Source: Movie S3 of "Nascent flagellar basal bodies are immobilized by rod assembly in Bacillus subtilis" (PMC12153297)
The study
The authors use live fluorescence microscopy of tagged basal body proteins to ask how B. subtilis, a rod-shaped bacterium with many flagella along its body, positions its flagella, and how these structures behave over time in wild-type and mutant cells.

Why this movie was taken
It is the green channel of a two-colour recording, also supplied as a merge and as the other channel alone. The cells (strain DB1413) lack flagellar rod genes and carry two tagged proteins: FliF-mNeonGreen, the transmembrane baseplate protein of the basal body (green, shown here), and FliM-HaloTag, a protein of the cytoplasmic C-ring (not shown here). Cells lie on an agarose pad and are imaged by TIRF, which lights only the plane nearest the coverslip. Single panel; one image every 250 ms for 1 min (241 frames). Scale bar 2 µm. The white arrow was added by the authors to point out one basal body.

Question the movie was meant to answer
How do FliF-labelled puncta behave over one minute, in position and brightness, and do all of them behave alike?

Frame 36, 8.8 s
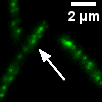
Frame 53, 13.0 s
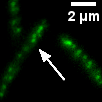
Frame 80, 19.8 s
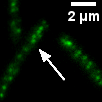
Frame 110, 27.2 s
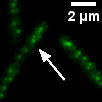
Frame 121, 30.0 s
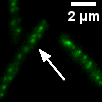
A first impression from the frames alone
One site gains FliF signal and shifts, holds for about 45 s, then reverses both changes. Frames: the marked punctum brightens and its centre steps toward the near flank between about 5 and 8 s. It stays there through 52.5 s. By 54.8 s it is much dimmer and back near its starting place relative to the upper-end punctum. Neighbours about 0.4 µm away show neither step. Inference: a mobile basal body paused beside a stationary one and then left, so rodless bases may switch between mobile and arrested states. The reversal of both position and brightness is what makes a visit more likely than ring growth. No arrival or departure track is seen.

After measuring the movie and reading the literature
A rodless flagellar base moves, slows, then leaves
In one bacterium that cannot build the flagellar rod, a single flagellar base crept about 150 nm past a stationary neighbour in a few seconds, stayed within a small area for about 40 s, then disappeared from that spot, with both of its labelled proteins changing together.

Bacillus subtilis flagellar bases are thought to drift in the membrane until the growing rod pins them in the wall. The cell filmed here lacks the early rod, so how one of its bases slows is informative. Everything below concerns one base in one cell. No exit track was found, and no other movie shows a rodless cell, so repetition cannot be tested.

The first reader saw a FliF spot brighten, shift, hold and reverse. The shift is real. After registration on everything but the target, the spot moves toward the left flank between about 4.5 and 8 s and back at 53 to 54.5 s, and separately recorded FliM follows (r = 0.93). None of 11 comparison puncta makes a lateral step above 17 nm; this site reaches 35 to 38 nm. The final loss is seen in both proteins. The initial gain is no larger than fluctuations elsewhere.

FliM shows what moved. The stationary FliF neighbour carries little FliM, so FliM reports the mobile base almost alone. It was there from the first frames and crossed about 150 nm through intermediate positions. An arrival at 5 s is therefore not supported, although FliF alone cannot exclude it.

By the authors' diffusion measure, FliM is above their limit in 23 of 193 segments, nearly all during the crossing, and below it throughout the hold; a simulated static spot never passes (0 of 500). FliF, diluted by the static neighbour, passes in only 6 of 193 and would not count as mobile alone. The hold is not complete arrest: the two channels still share 15 nm of lateral movement, against at most 6 nm in 8 controls. Confinement or slow diffusion is thus likelier than binding. The cause of slowing, and whether the base left or fell apart, are untested. The authors note that intense two-colour light reduces mobility.

Smaller shift-and-return or shift-and-fade events occur once each in Movies S5 and S1, in cells with rods genes; 50 of 55 measured objects there and in S6 barely move.

The paper's arrow already marks this base as moving. It reports that about 80% of rodless bases are immobile and mentions restricted diffusion, while its model has rod disassembly free a stalled base. What is left as new is one two-colour time course of a rodless base moving, lingering and disappearing beside a FliM-poor neighbour. It is a lead for re-analysing existing tracks.

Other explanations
1. Visitor arriving from elsewhere at about 5 s (first reader). For: FliF amplitude and the ratio to a neighbour rise; FliF needs the body only weakly before f18. Against: FliM is already strong there. Transfer from A: FliF at A falls, but FliM at A stays about 40-55. 0.1.
2. Drift, focus or bleaching. Against: registration, controls, two channels. May explain the small gain. 0.03 for the whole event.
3. Two fixed spots with anti-phase brightness. Against: intermediate positions and the further excursion to about +95 nm at f209-212. 0.05.
4. Ring growth, then disassembly. Against growth: the path; FliM does not exchange in FRAP, though in rod-positive strains. Final disassembly is not excluded. 0.05 for growth plus disassembly.
5. Slow or confined diffusion without binding, or light-induced slowing (authors report less mobility under intense multi-fluorophore excitation). Accepts the motion; favoured over arrest by the residual shared motion.

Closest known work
PMC12153297 (source, opened): nearest. Same body, already called moving; rod-independent immobility and restricted diffusion already discussed. New here: the time course of one body (move, confined hold, loss) and its FliM-poor stationary neighbour. It cites E. coli basal bodies with free and restricted diffusion (ref. 104), which I did not find in open search. PMC13584718 (opened in passages): repeats the mobile-until-captured model for Salmonella; no pause tracking there. PMC11236974 (opened in passages): polar diffusion-capture of FliF by FlhF/FliG/HubP; no reversible stop there. PMC4627819 (abstract only): static and mobile bactofilins in B. subtilis; different proteins.

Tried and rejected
Duplicate frames: none. Drift: rejected by registration. Intensity-step test: not discriminating. First FliM fits spoiled by the drawn arrow, redone masked. Free single-spot tracking of touching puncta: unreliable, A jumped onto the target. Residual maps for an arriving or departing track: none convincing. True arrest, tested by shared two-channel motion against 8 controls: came out against it.

